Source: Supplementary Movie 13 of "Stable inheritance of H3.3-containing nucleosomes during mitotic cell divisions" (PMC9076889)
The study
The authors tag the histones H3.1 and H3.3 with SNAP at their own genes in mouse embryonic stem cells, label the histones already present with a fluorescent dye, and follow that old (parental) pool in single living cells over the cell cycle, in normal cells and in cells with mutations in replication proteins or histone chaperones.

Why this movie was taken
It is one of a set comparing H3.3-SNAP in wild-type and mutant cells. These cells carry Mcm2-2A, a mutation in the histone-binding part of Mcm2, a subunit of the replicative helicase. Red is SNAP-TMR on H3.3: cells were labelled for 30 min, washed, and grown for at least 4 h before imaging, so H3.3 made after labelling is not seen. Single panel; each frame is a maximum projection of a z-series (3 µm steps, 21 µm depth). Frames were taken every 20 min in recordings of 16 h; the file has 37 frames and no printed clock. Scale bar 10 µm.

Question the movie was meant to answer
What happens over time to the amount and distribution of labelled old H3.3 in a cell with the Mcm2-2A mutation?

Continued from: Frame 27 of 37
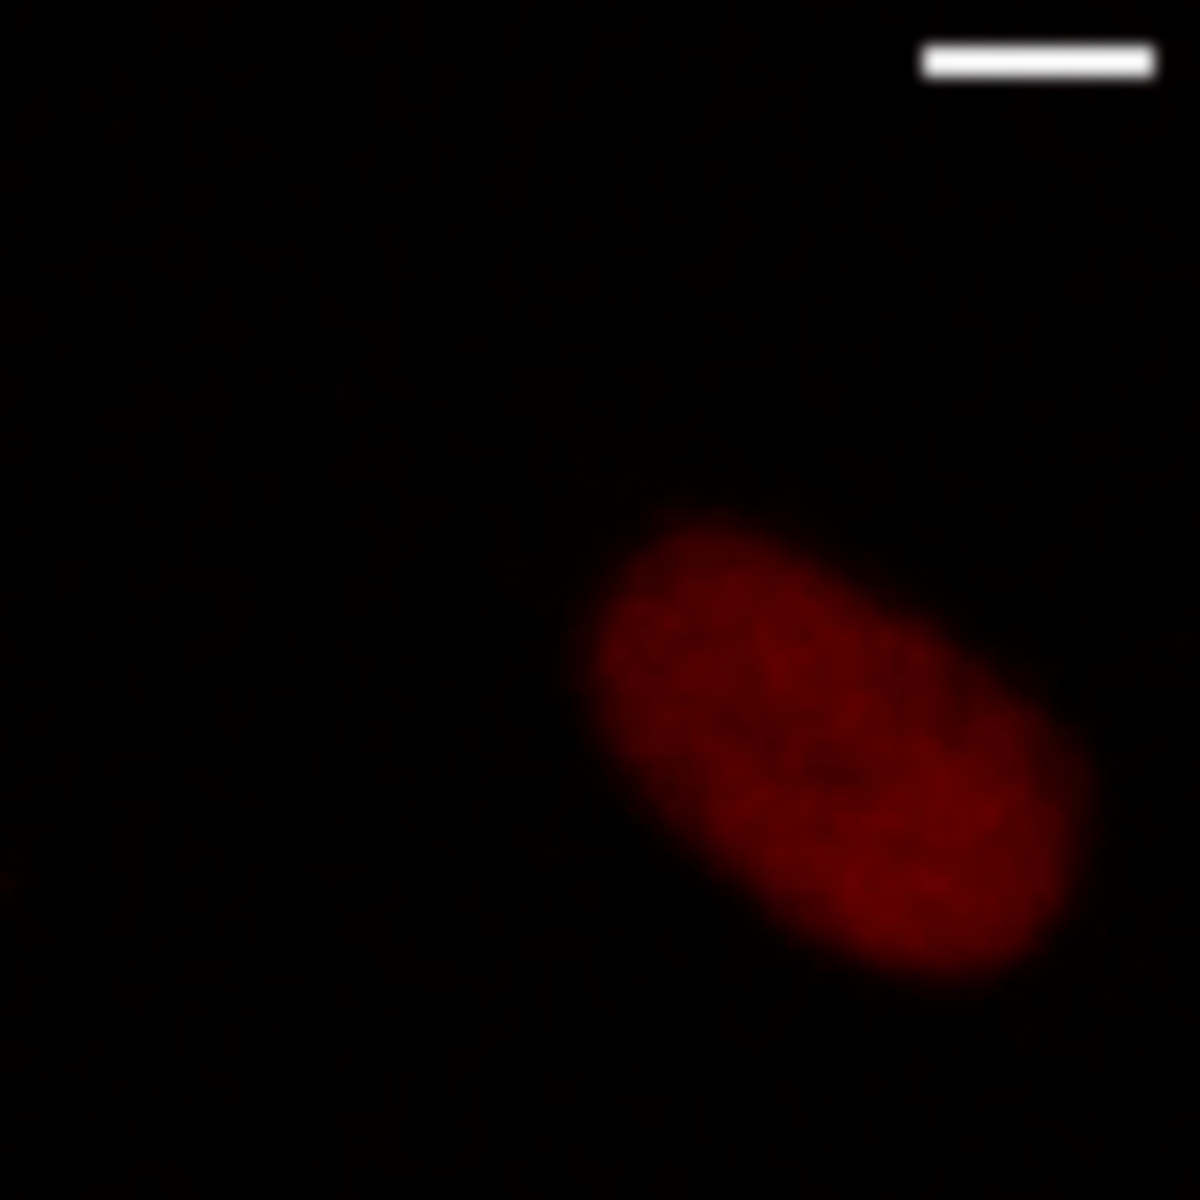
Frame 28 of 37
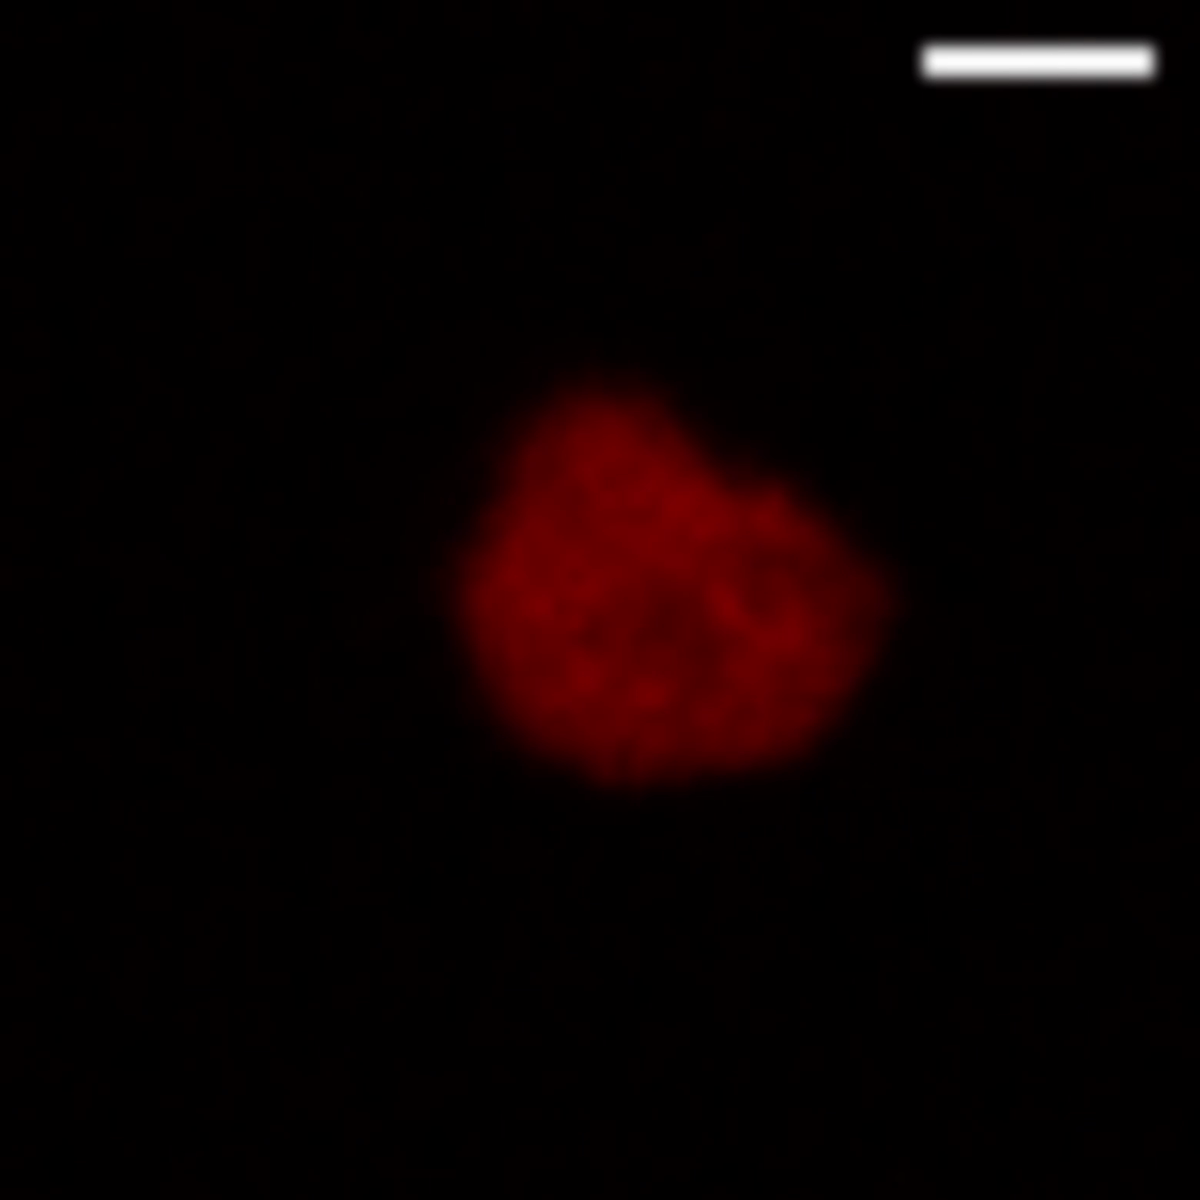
The nucleus recoils from its stretched shape and buckles within 20 minutes, while its chromatin keeps the old H3.3. The 24 µm oval shortens to an irregular body of about 18 by 17 µm, with a notch in one flank and a blunt corner beside it, and travels roughly 10 µm. Release of the stretching force, with a neighbour or the cytoskeleton now indenting that flank, could explain this; dish drift could explain only the travel.

The H3.3 signal rises by about a fifth as the outline shrinks by a similar fraction, so the previous dimming was largely reversible and not loss of old H3.3.

The chromatin mottling coarsens along with the recoil, with small bright clumps and strands around two H3.3-poor patches, probably nucleoli. It only returns to the coarseness it had before the stretch, so closer packing explains it well. The edge is indented, not broken into chromosomes, and the cell is best read as still in interphase.

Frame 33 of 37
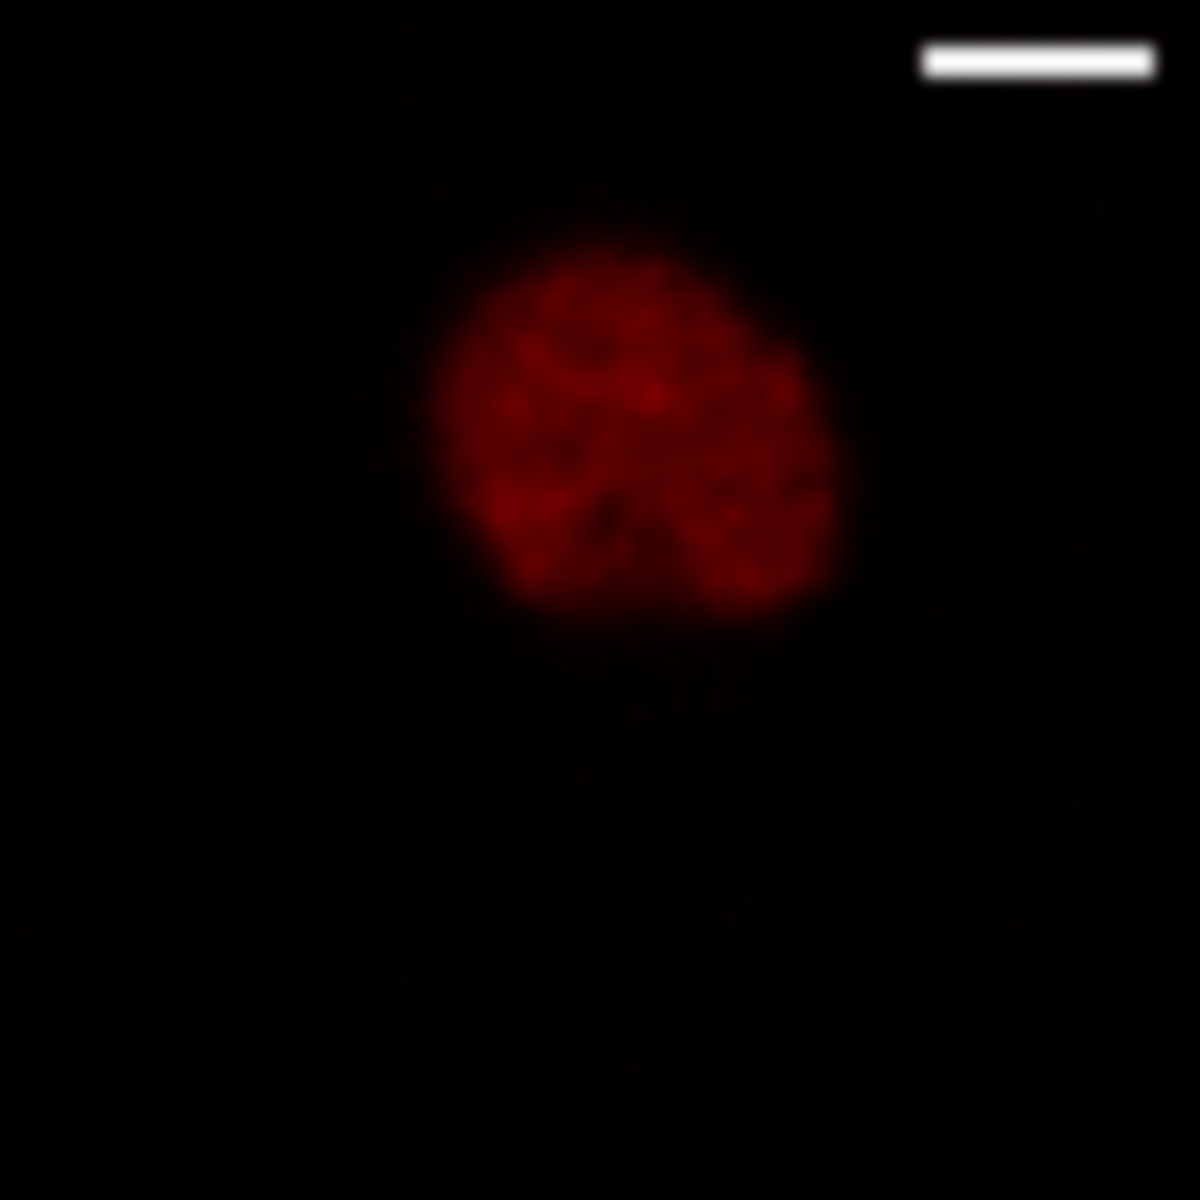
The cell has not entered mitosis. Over another 100 minutes it remains in interphase and keeps most of its old H3.3 in chromatin. Within 20 minutes the notch is gone and the nucleus is a smoother oval of about 20 by 15 µm, so the indentation was a passing mechanical distortion. It then shortens a little, to roughly 18 by 15 µm. In the last 20 minutes it travels about 6 µm, though dish drift could contribute.

The H3.3-poor zone shifts from the centre to one edge, where it widens and finally opens onto a weakly labelled rim between two brighter lobes. A rotating nucleus could carry a nucleolus there, but a local indentation or thinning of the nucleus now fits at least as well.

The mottling becomes coarser over the last 40 minutes than at any earlier time, without separate chromosomes and without a smaller or brighter nucleus. That could be the first condensation of chromatin, or sharper focus.

The H3.3 signal falls by about a tenth although the outline has the same area as 100 minutes ago, so spreading cannot explain it. Brightness times area is now roughly a fifth below its value at the start. Bleaching, a taller nucleus that hides signal in the projection, or modest eviction are all possible. Most of the pool is still here; sharing between daughters is untested.

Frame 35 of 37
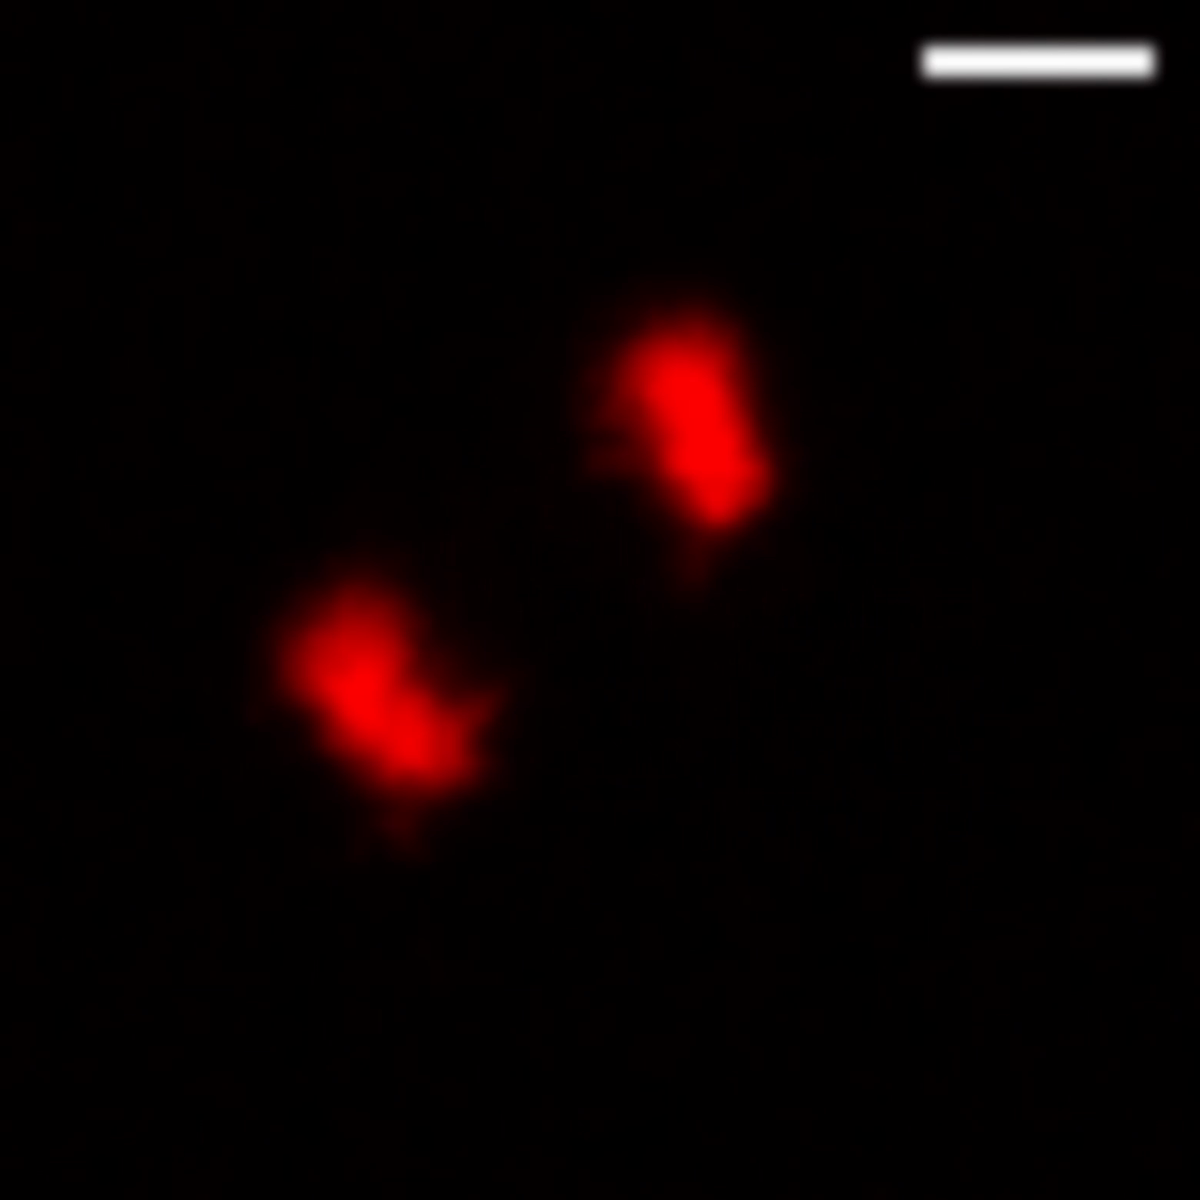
The cell has now divided its chromosomes, and its old H3.3 stayed bound to them throughout. Within 20 minutes the nucleus became a ragged cluster of condensed clumps, probably prometaphase; 20 minutes later two compact chromosome masses, each about 9–10 µm long, lie nearly 18 µm apart. That spacing fits late anaphase or early telophase, with the spindle having pulled sister chromatids apart. Short projections facing the gap are probably trailing chromosome arms, and no labelled bridge joins the masses.

The much brighter H3.3 signal reflects compaction of a closed pool, not new histone, and little appears in the cytoplasm. The coarsening in my last note was therefore probably late G2 or early prophase.

Both sets carry similar signal, although near-saturated display limits comparison. Even sharing does not rule out an Mcm2-2A strand bias: leading and lagging segments alternate along each chromatid, so their totals should roughly average out.

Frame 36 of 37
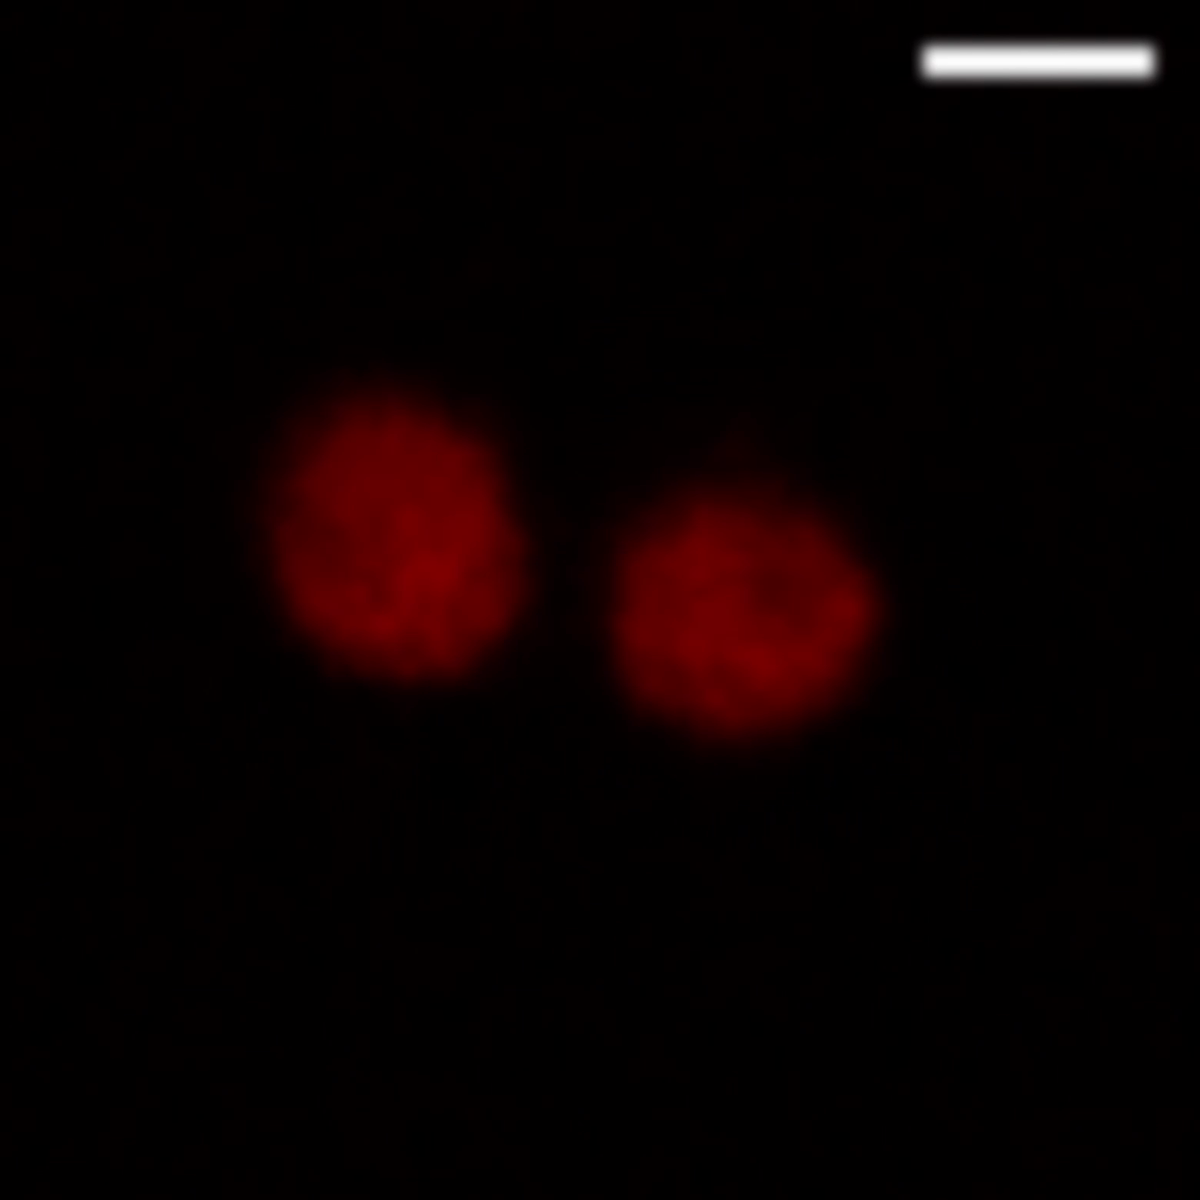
The two daughters have left mitosis and rebuilt interphase nuclei, each holding a share of the old H3.3. Within 20 minutes the compact masses loosened into smooth, finely mottled nuclei about 11–12 µm across, so they are probably in early G1 inside new nuclear envelopes. A dimmer patch in one may be a nucleolus re-forming. Their centres draw in to about 15 µm and the line between them turns by roughly 50°, perhaps as the daughters respread; cytokinesis cannot be seen without a membrane marker.

The H3.3 signal falls by more than half while each outline grows two- to threefold, as expected when the same histones spread through decondensed chromatin, so it need not mean loss.

With the display no longer saturated, the daughters look closely matched in size and brightness, which supports near-equal sharing more firmly. Each should inherit about half the mother's pool, a dilution by division. Any Mcm2-2A strand bias would still be averaged out at this scale.

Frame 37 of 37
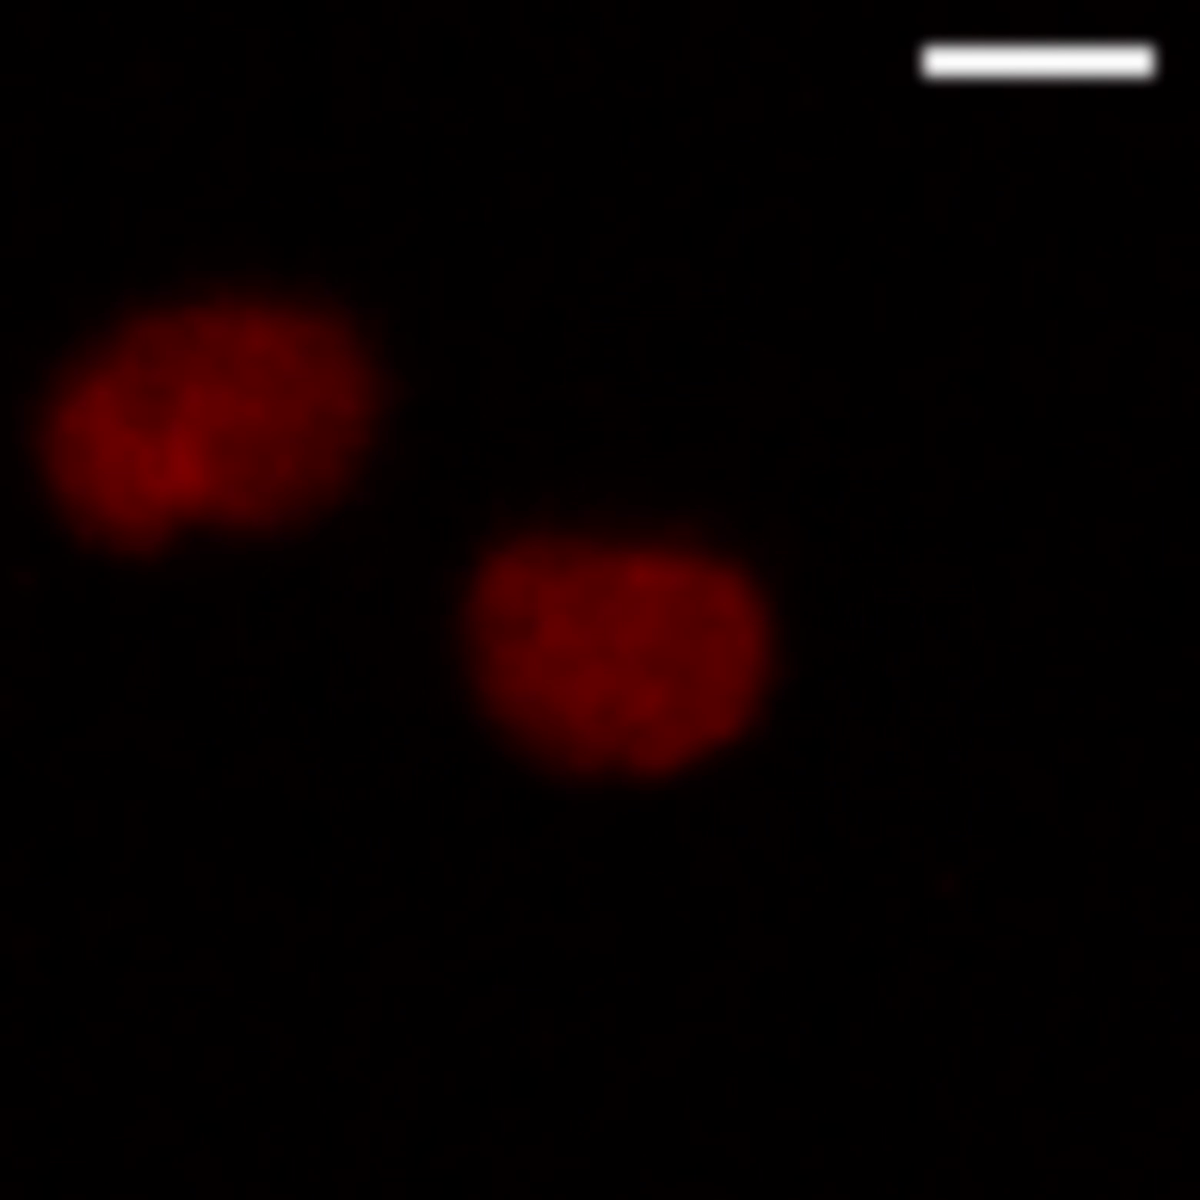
The daughters move apart and reshape as young G1 nuclei, each keeping its inherited old H3.3 in chromatin. In 20 minutes their centres separate from about 15 to 20 µm. Dish drift could explain motion they share, but not this spacing, so the daughter cells are probably respreading and migrating apart. Both nuclei change from nearly round to wider ovals, about 14 by 10–11 and 13 by 10 µm, and one gains a notch, probably from cytoskeletal or neighbour pressure. The notched nucleus has a clear H3.3-poor patch, probably a nucleolus re-forming, beside a brighter clump that may be chromatin still compact; its sister shows only a shallow dip near one edge.

The H3.3 signal falls by about 13% as the outlines grow by about 15%, so brightness times area is unchanged, as continued decondensation or flattening would give. The daughters remain similarly bright and hold nearly equal shares.

Over 12 hours, then, this Mcm2-2A cell shows no wholesale loss of old H3.3, and division shares it roughly equally. Together the daughters match the mother's brightness times area just before mitosis, so none was visibly lost in division. That value is nevertheless about a quarter below the first frame, a decline that built up in interphase. Bleaching and projection could produce it, so modest loss would need summed z-stacks and many wild-type cells, and strand bias remains unresolved.

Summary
Old H3.3, labelled once and never replenished, stays mostly in the chromatin of this Mcm2-2A embryonic stem cell and is passed to both daughters. From 0 h to about 10 h 40 min the cell remains in interphase. Its nucleus travels, turns and changes shape, with the strongest episode at 8 h 20 min to 9 h, when it stretches to about 24 µm and then recoils. Local H3.3 brightness rises when the nucleus narrows and falls when it spreads, as a closed pool would. Over the first 4 h brightness falls by about a fifth while the nuclear outline grows by a similar fraction, so the pool is mainly being spread. Afterwards brightness times area drifts slowly down.

By 11 h the chromosomes have condensed, probably in prometaphase, and by 11 h 20 min two compact sets have separated, with H3.3 still on them. By 11 h 40 min both sets have decondensed into interphase nuclei, which move apart by 12 h. Replication must have preceded this division, probably at least partly during the movie, but the label does not show when. At the fork, Mcm2 is known to help pass old histones mainly to the lagging strand (PMC9681210).

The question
This movie answers the question partly. Brightness alone falls by about a third before mitosis, but much of that is spreading: brightness times area stays within about 5% for 4 h, is about 8% down at 7 h 20 min and about 23% down at 10 h 40 min. Mitosis removes nothing measurable, since the two daughters together match the mother just before division and share the signal nearly equally (about 53:47, then 51:49). So the cell keeps most of its old H3.3 and halves it by division. Two wild-type H3.3 cells filmed in the same study also dim as their nuclei spread; their brightness times area ends about 14% lower and 10% higher before mitosis. This mutant cell lies below both, but a maximum projection is not total amount, bleaching and nuclear height are uncontrolled, and three cells cannot assign the difference to Mcm2-2A. In other work, substantial loss of parental histones at forks followed when both the Mcm2 and POLE4 routes were disabled (PMC11837984). Strand bias is unresolvable here.

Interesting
The H3.3 decline that spreading cannot explain is gradual and late, mostly after 4 h; between 9 h and 10 h 40 min the signal drops by about a tenth with the outline unchanged. It could mean slow eviction, for instance at enhancers, where H3.3 turnover is known to be high in mouse embryonic stem cells (PMC4965263), but bleaching or a nucleus growing taller fits equally. Confidence is low. Summed z-stacks, bleaching controls on fixed cells and transcription inhibition would test it.

The nucleus deforms strongly and recovers within 20 minutes (frames 26–28). I am sure of the reshaping but unsure of its cause. In mouse embryonic stem cells the actin cap over the nucleus is absent (PMC3344930) and lamin A/C rises on differentiation (PMC5237523), so a poorly braced nucleus may yield to neighbours or actomyosin. Labelled membranes and faster imaging, with myosin inhibition or lamin A expression, could separate these.

H3.3-poor patches recur in the mother, and a clear one reappears in a daughter within 20 to 40 minutes of the separated sets. They are probably nucleoli re-forming in early G1, with moderate confidence; some edge patches could be folds. Imaging fibrillarin or nucleophosmin together with a lamin marker would distinguish them.

